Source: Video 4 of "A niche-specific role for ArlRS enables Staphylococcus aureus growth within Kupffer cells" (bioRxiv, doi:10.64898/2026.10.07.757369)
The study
The authors infect mice through the bloodstream with S. aureus and image the liver by spinning-disk intravital microscopy. They test whether bacterial two-component systems (sensor-regulator pairs), including ArlRS, matter for the bacteria in Kupffer cells, the macrophages resident in liver sinusoids.

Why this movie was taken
It compares three strains early after infection. Anaesthetised C57Bl/6 mice received 5×10^7 CFU intravenously at about 1 min of recording. According to the caption, three clips follow one another: wildtype MW2, ΔarlRS (lacking ArlRS), then ΔarlRS complemented with arlRS. Purple: Kupffer cells (anti-F4/80 AF750). Green: S. aureus making GFP constitutively from a plasmid. One field per clip, 10× objective, after an opening title card. The caption gives about 20 min per clip; the printed clock reads 21 min 55.8 s at the end of the last clip. Frame interval not stated. Scale bar 60 µm.

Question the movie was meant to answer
Where and when do bacteria of each strain appear in the liver after injection, how do they relate to Kupffer cells, and do the strains differ?

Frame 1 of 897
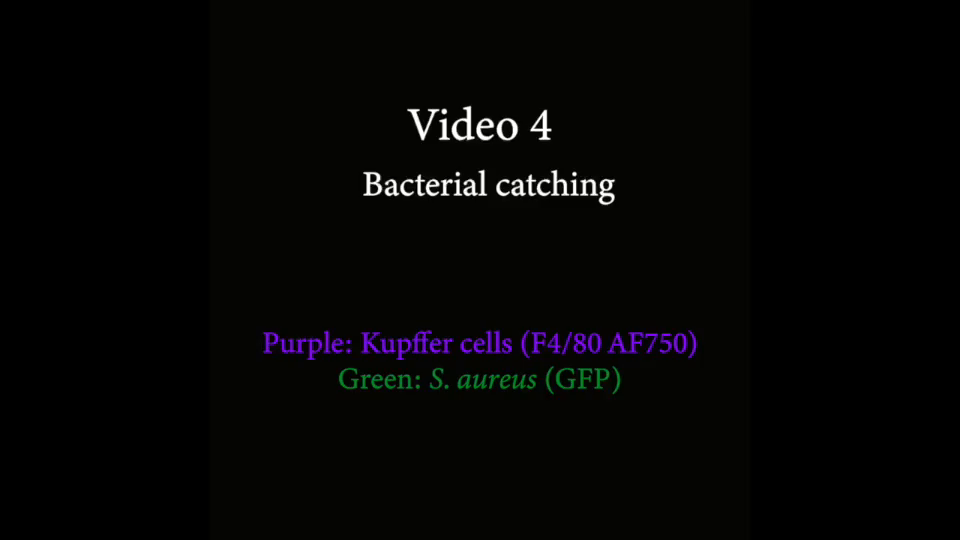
Kupffer cells are macrophages anchored inside the liver sinusoids, with much of their surface exposed to slow-moving portal and arterial blood. From other work, they are the main filter for blood-borne *S. aureus*: they pull cocci out of flow within minutes, using complement receptors such as CRIg, which can bind lipoteichoic acid directly, and scavenger receptors. They then engulf the bacteria into phagosomes that acidify and load with oxidants, although some staphylococci survive there.

ArlRS is a sensor kinase and response regulator pair. In other studies it controls, partly through MgrA, large surface proteins, capsule, and agglutination. Losing it could therefore change how bacteria clump, stay in circulation or present ligands to the macrophage, or it could matter only after uptake. Comparing wildtype, ΔarlRS and the complemented strain in the first 20 minutes tests the capture step; GFP reports where bacteria are, and F4/80 marks the macrophage surface. At this magnification, overlap will show association, not proof of internalisation, and GFP alone will not prove viability.

No tissue is visible yet: this frame is a title card reading "Bacterial catching", so it says nothing about the Kupffer cells or bacteria. The first clip should supply the pre-injection baseline.

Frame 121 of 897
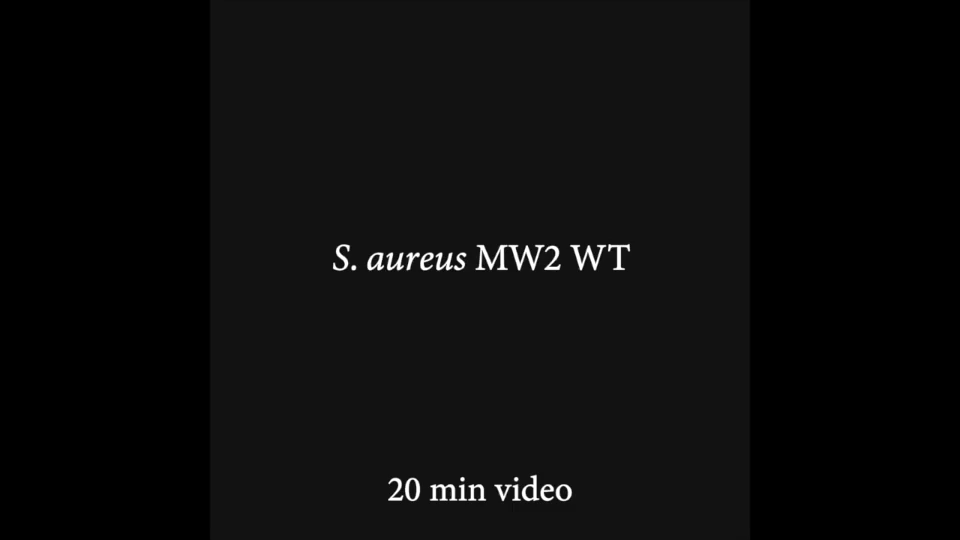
The wildtype strain comes first: this card announces *S. aureus* MW2 WT and a 20 min recording, and no liver tissue has appeared yet, so nothing can be said about Kupffer cells or bacteria.

MW2 is a community-acquired MRSA strain of the USA400 lineage, known from other work for strong toxin expression. It carries an intact ArlRS, so its clip sets the reference for capture. If Kupffer cells filter it as they do other *S. aureus*, GFP should be absent before injection at about 1 min, then appear as spots that stop on F4/80-positive cells and accumulate until the blood is largely cleared. Bacteria halted away from F4/80 would instead suggest binding to endothelium, platelets or neutrophils, or lodged clumps. The ΔarlRS clip can then be judged by how fast GFP accumulates and where it stops, though one field per strain limits any comparison of amounts.

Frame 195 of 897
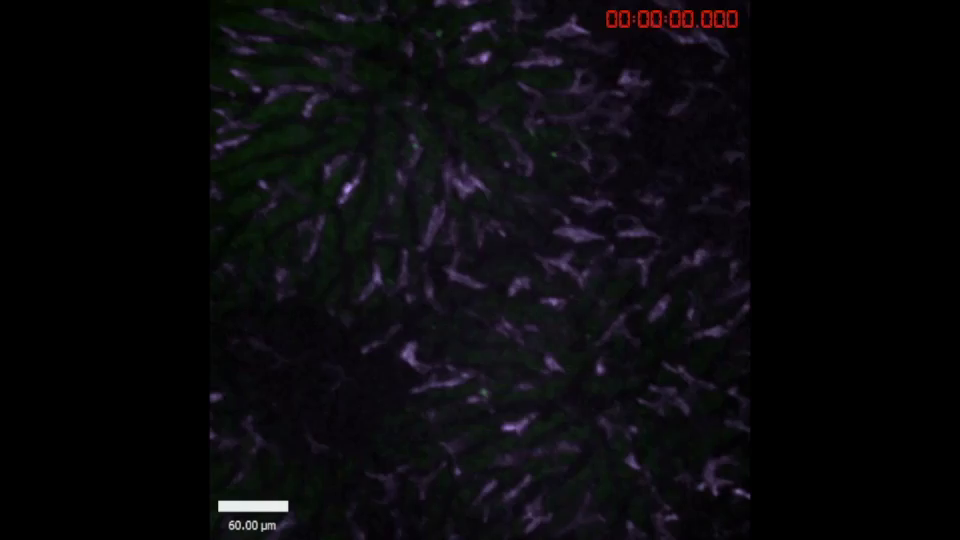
The liver is at rest before infection: the printed clock reads zero, about a minute before injection. Kupffer cells already occupy the sinusoids as a dispersed network of elongated and branched F4/80-positive bodies, many lying along the dark channels between hepatocyte plates. Blood entering these channels should therefore pass macrophages repeatedly, so capture needs no recruitment.

In two areas the channels converge, probably on central venules draining neighbouring lobules. Few Kupffer cells sit at the upper convergence, consistent with other work showing that they are enriched nearer the portal inflow, where bacteria arrive first, though no vessel label confirms the zones.

My earlier expectation of an empty GFP channel needs correcting: hepatocyte plates glow faintly, most likely from flavins and lipofuscin, and a few small bright specks are present, some beside Kupffer cells. Before injection these are probably autofluorescent granules or debris, so only new spots should count as bacteria.

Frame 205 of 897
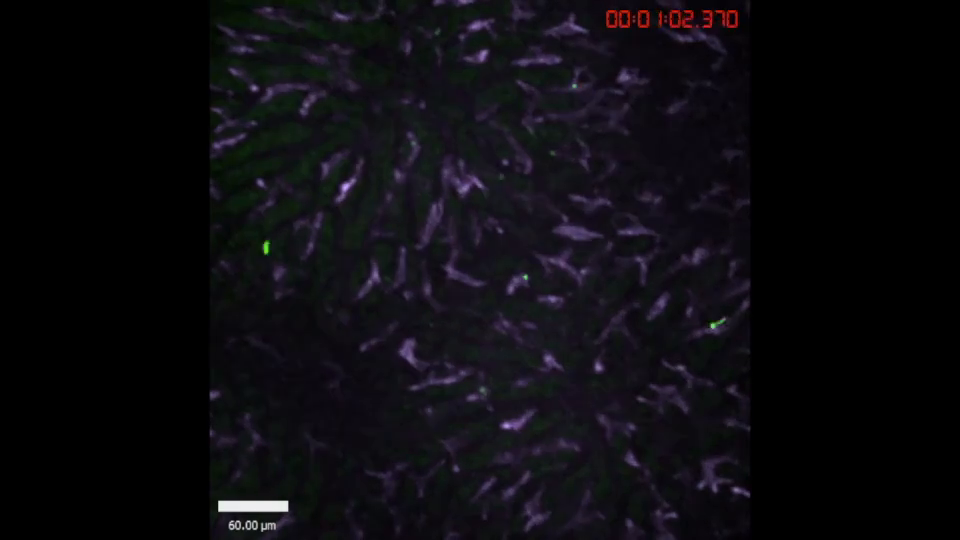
The first wildtype bacteria have reached the liver, and some are already beside Kupffer cells. No new spots had appeared by 41.6 s, but by 1 min 2 s a few bright GFP objects are present, which fits rapid delivery in the bloodstream just after injection. One compact spot touches the end of a Kupffer cell, a fainter one lies by another, and a spot with a tail runs along a third; a bright elongated object has no obvious F4/80 partner.

The elongated objects are roughly 10 µm or more long, against about 1 µm for a single coccus. They are probably bacteria or clumps smeared by flow during the exposure, though stationary aggregates are possible. One time point cannot separate passing from capture; persistence will.

The Kupffer cells have not moved or changed shape, so these first contacts depend on blood bringing bacteria to them. Several pre-injection specks stayed put, supporting their reading as background.

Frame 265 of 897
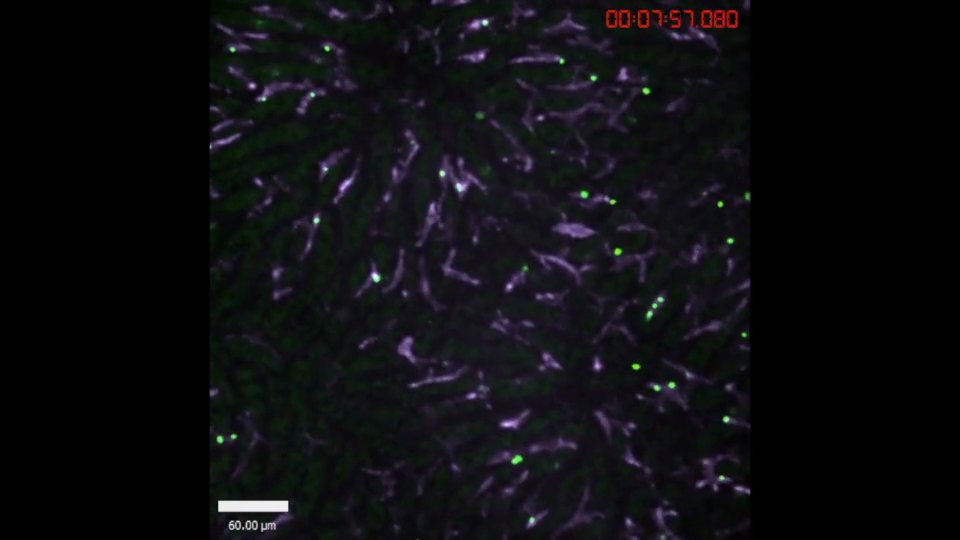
Kupffer cells are now taking wildtype bacteria out of flow and holding them. At least three GFP spots already rest on F4/80-positive cells at 1 min 23 s, within half a minute of injection, and stay through 8 min; more follow steadily. One cell gains two to three spots by 3.5 min and keeps them, and another catches a second spot by 7 min. The field fills to about 35 spots by 7 min, while many Kupffer cells remain empty, so capture probably depends on chance encounters more than on available macrophages.

Bright streaks appear in single frames and then vanish, as did the elongated objects at 1 min, which supports smearing by flow. Bacteria were therefore still circulating near 7 min. The first compact contact had also gone by 1 min 23 s, so touching does not guarantee capture.

F4/80 signal rises from injection onward, first as haze and then as brighter cells, with no cell arriving. This is probably free antibody in the blood binding, and it reveals processes that were dim before. Several stable spots still lack an obvious F4/80 partner; endothelium, platelets, neutrophils or dim processes could hold them. Uptake is not resolved.

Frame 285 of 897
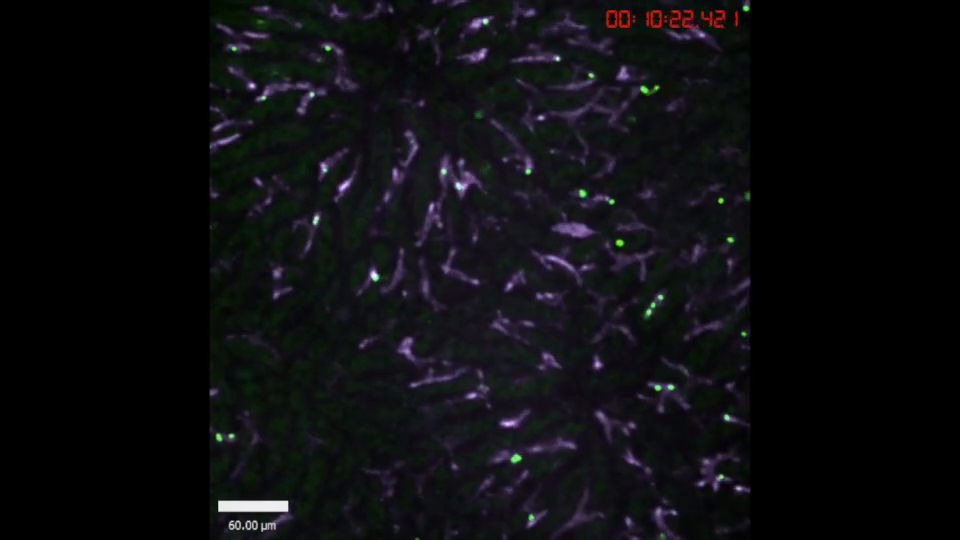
Wildtype bacteria already held by Kupffer cells mostly stay held, while new captures slow to a trickle. The cell carrying a row of three spots keeps all of them through 10 min 22 s. Another Kupffer cell gains one by 8 min 59 s and retains it. Brief streaks still cross the tissue, including one near the lower venous convergence at 9 min 20 s, so some bacteria remain in flow; fewer may be left to catch.

Binding is not always permanent. A bright spot without an F4/80 partner, in place since about 3 min, is gone between 8 min 59 s and 9 min 20 s without dimming first, and a fainter one at a Kupffer cell tip is lost by 9 min 41 s. Abrupt loss at full brightness fits detachment better than GFP loss. Another unpartnered spot creeps about 10 µm in two and a half minutes, fastest at about 5 µm per minute. That is far slower than rolling and is closer to a crawling leukocyte or a moving unlabelled process. One spot at a Kupffer cell's end shifts a few micrometres onto its body, which could be the macrophage drawing it in, but engulfment remains unproven.

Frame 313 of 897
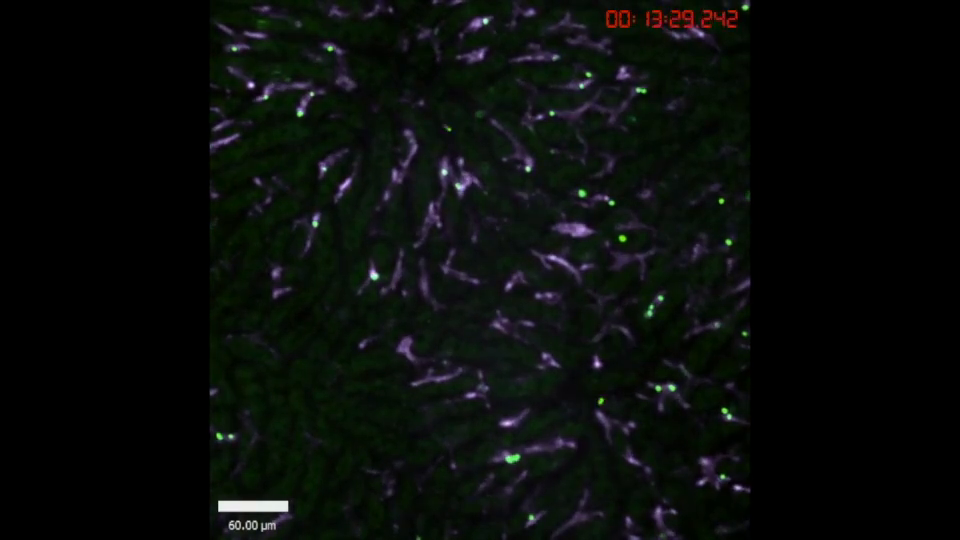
Kupffer cells catch another small batch of wildtype bacteria about 10 to 11 min after injection, following two minutes with almost no lasting capture. At least four cells gain a GFP spot and hold it: one near its tip by 10 min 43 s, one at the end of a branch by 11 min 4 s, one along an empty cell by 12 min 6 s, and one already carrying bacteria that takes a second by 12 min 27 s. Circulating bacteria are therefore not exhausted.

A held focus also seems to catch a newcomer: at 10 min 22 s a passing object meets it, and from the next view it is a lasting doublet. Repeat capture could thus reflect bacteria sticking to each other as well as a favourable position in flow.

A compact cluster on another Kupffer cell becomes longer and lobed by 11 min 45 s and stays so. Arrival of more bacteria or rearrangement of the clump is likelier than growth, since *S. aureus* divides over tens of minutes.

In the cell holding three spots, two end up slightly closer, perhaps through membrane or phagosome movement. Two bright spots, one near the lower venous convergence, appear only at 13 min 29 s; persistence must show whether they are bound.

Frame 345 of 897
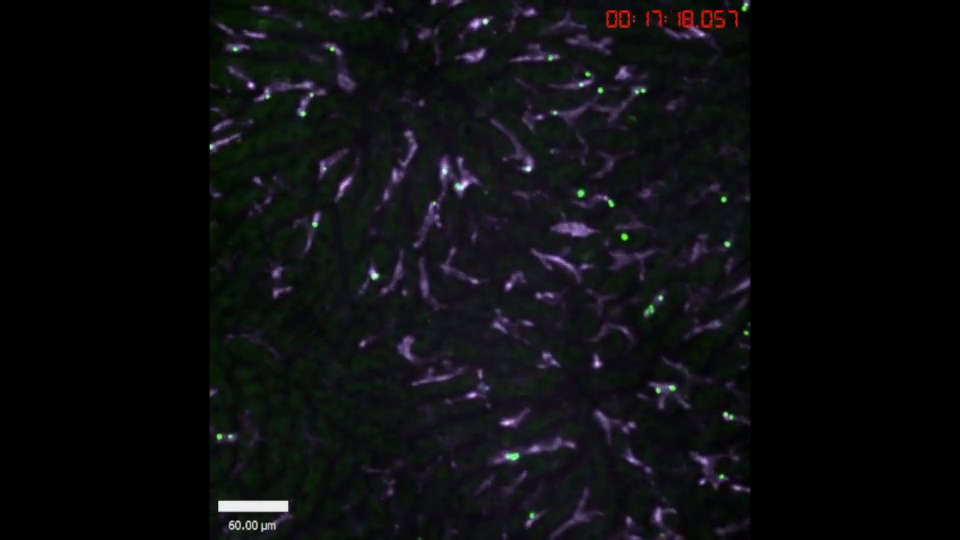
Capture continues but is now sparse, and bacteria already held are being rearranged on or inside the Kupffer cells. Both late spots from 13 min 29 s are gone by 13 min 50 s, so they were bacteria passing in flow or bound only briefly. A new spot stops beside a Kupffer cell branch by 15 min 54 s and remains through 17 min 18 s, so some bacteria are still circulating.

In the cell that held a row of three spots, the lower two break into several smaller, dimmer dots from about 14 min 52 s. The lobed cluster on another Kupffer cell also becomes more compact by 15 min 13 s. Membrane wrapping or phagosome movement would explain both, and acidification could dim GFP, but a clump loosening or a focus shift would look similar. The bright unpartnered spots stay bright and nearly in place, so they are firmly held, by something F4/80 does not show. No Kupffer cell migrates.

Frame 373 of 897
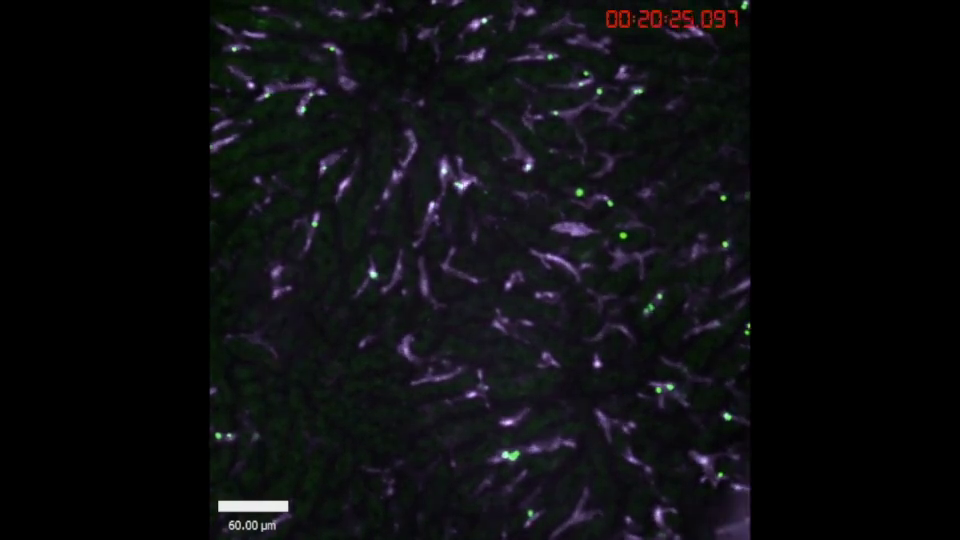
Kupffer cells have largely finished catching wildtype bacteria in this field and are now keeping and gathering what they hold. I see no clear new capture inside the field from 17 min 18 s to 20 min 25 s. A single streak at 19 min 23 s, aligned with flow into the lower venous convergence and gone by the next view, shows that at least some bacteria still escape the filter.

On one Kupffer cell, two neighbouring spots draw into one by 18 min 41 s and stay together. The cluster on another spreads again into lobes, so its earlier compaction was not lasting. Traffic of phagosomes or membrane folding could bring bacteria together or apart within minutes, though clumps shifting on the surface would look the same.

The bright unpartnered spots persist, so stable arrest does not require visible F4/80. The wildtype reference is therefore a few dozen held foci, mostly on stationary Kupffer cells, with many macrophages still empty.

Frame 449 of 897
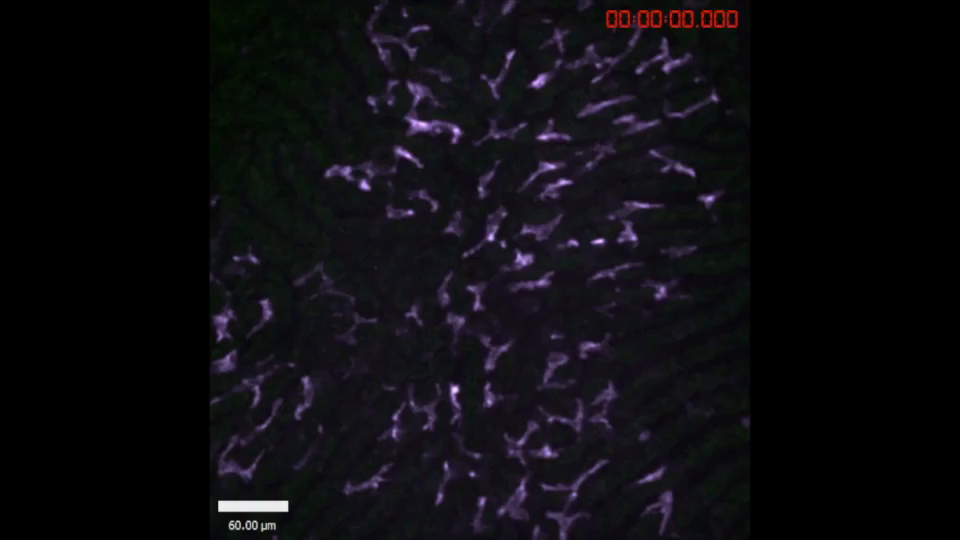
A second mouse's liver is now at rest, about a minute before it receives ΔarlRS bacteria: the clock has restarted at zero and the sinusoids lie in a new field. Resident Kupffer cells again form a branched, dispersed F4/80-positive network, at least as dense as in the wildtype clip, so the capturing macrophages are in place before the mutant arrives. They thin out toward the upper left and lower right, where sinusoids still run. These may be zones nearer central venules, but no vessel marker confirms it, and bacteria passing there would meet fewer macrophages.

No distinct GFP spots stand out, making this a cleaner baseline than the first. Hepatocyte autofluorescence is also dimmer, perhaps from display settings or tissue differences, so spot brightness should not be compared directly between strains.

If ArlRS shapes capture, the mutant's arrest should differ in timing, number or location. If it matters mainly after uptake, the first 20 minutes may resemble wildtype.

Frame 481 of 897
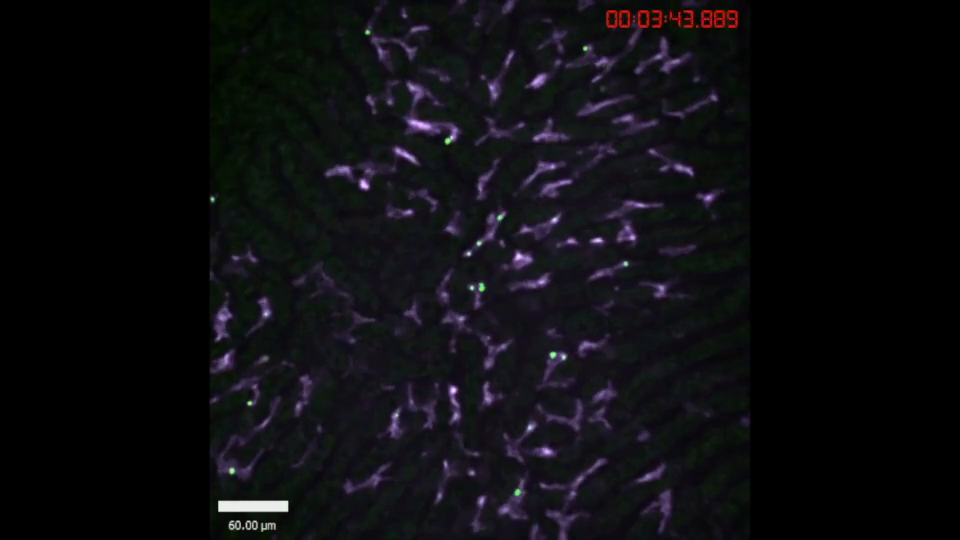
Kupffer cells catch the ΔarlRS bacteria promptly, so ArlRS is not required for arrest from flow. No GFP spots are present at 20 s; by 1 min 21 s, soon after injection, two sit on branch tips of one Kupffer cell and fainter ones touch the tips of two others. The first cell holds a third by 1 min 42 s and keeps all three through 3 min 44 s. Another gains two at its upper end by 1 min 42 s, and a further cell builds a row along its thin process, again showing repeat capture by favoured cells. Nearly twenty foci are now held, nearly all on or touching F4/80, while many macrophages remain empty.

Many spots sit at tips and ends, probably because these processes reach into the blood stream; in other work Kupffer cells seize circulating particles with such protrusions (PMC9525399). A streak at 3 min 3 s, seen once where Kupffer cells are sparse, is probably a bacterium or clump passing in flow. The regions with few macrophages gain almost no stable spots, supporting Kupffer cells as the main trap. Early timing resembles wildtype, but one field each cannot exclude a modest difference, and uptake remains unresolved.

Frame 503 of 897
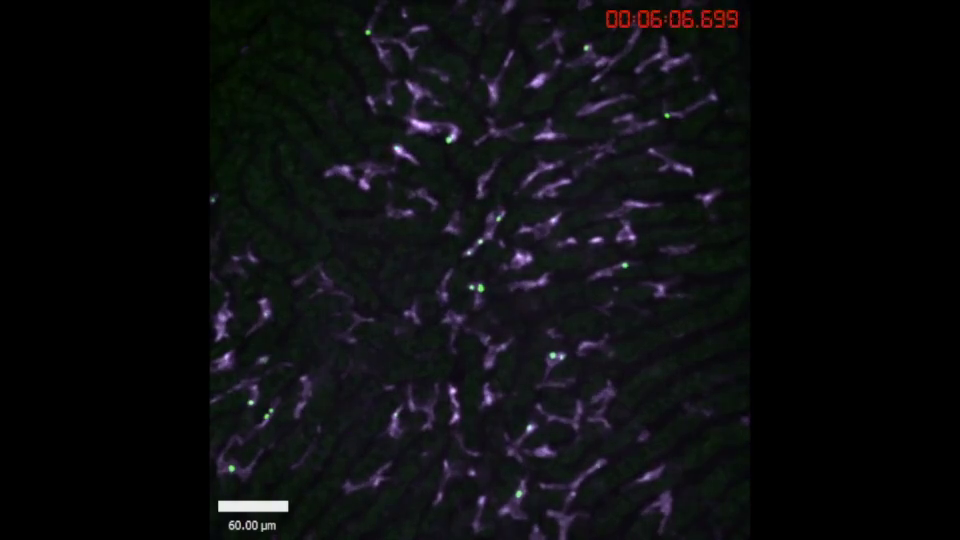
Kupffer cells keep catching ΔarlRS bacteria, but more slowly than in the first two minutes after injection. Three cells make clear new catches that last. One at the lower left holds a spot by 4 min 4 s and a second beside it by 5 min 5 s; another catches one at a branch tip by 4 min 25 s, and a third, previously empty, by 5 min 5 s. The bacteria held earlier almost all stay put, so ArlRS is not needed for stable attachment over minutes.

Some mutant bacteria still circulate. A streak appears once at 4 min 4 s, and a fainter one about 30 µm long runs along a macrophage-poor sinusoid at 5 min 26 s. Its length and dimness fit a faster-moving bacterium, and nothing is left bound there.

In one cluster, two touching spots draw into one. Clump packing, wrapping by the macrophage or a small focus shift could each explain this, so uptake remains unproven.

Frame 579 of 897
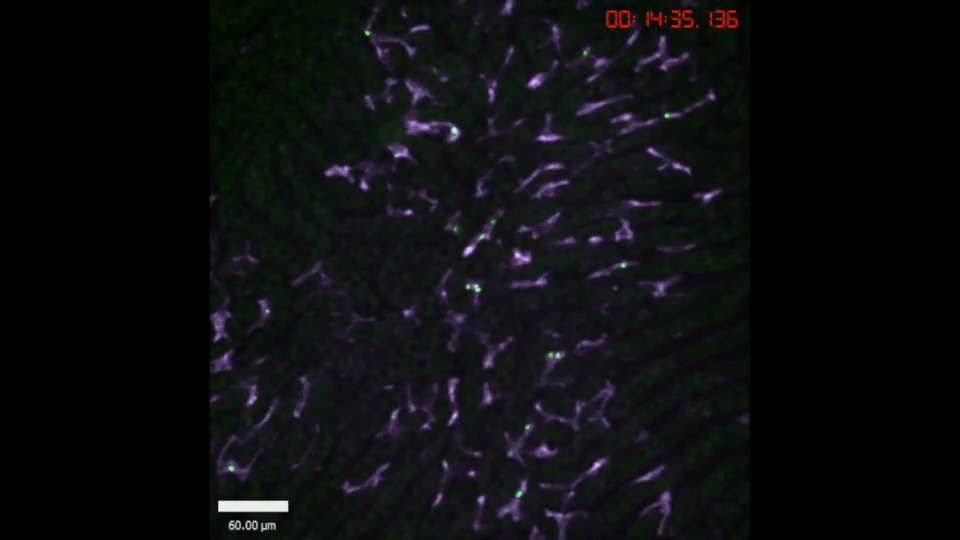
Kupffer cells have shifted from catching ΔarlRS bacteria to handling what they hold. The only clear lasting new focus stops beside a central macrophage by 7 min 49 s. A streak in a macrophage-poor sinusoid at 7 min 8 s shows that a few bacteria still circulate, but the blood is probably running low.

The clearest change is on the hooked Kupffer cell. Its bacterium travels about 10 µm inward from the edge of the tip, at roughly 1 µm per minute, and is surrounded by F4/80 signal from about 9 to 13 min. In other work Kupffer cell protrusions take up to 10 min to internalise what they catch (PMC9525399), so engulfment is the likeliest reading, though sliding over or under the cell would look similar.

About twenty bright foci fall to sixteen. At least three fade in place at the lower left and one on another cell. Phagosomal acidification quenching GFP or detachment could explain this, and focus drift probably adds to it, as F4/80 outlines soften late. The touching spots that drew together earlier separate again, then rejoin, so such merging need not mean uptake. Two hazy, hepatocyte-sized glows build up slowly, and one persists; they are too broad for cocci.

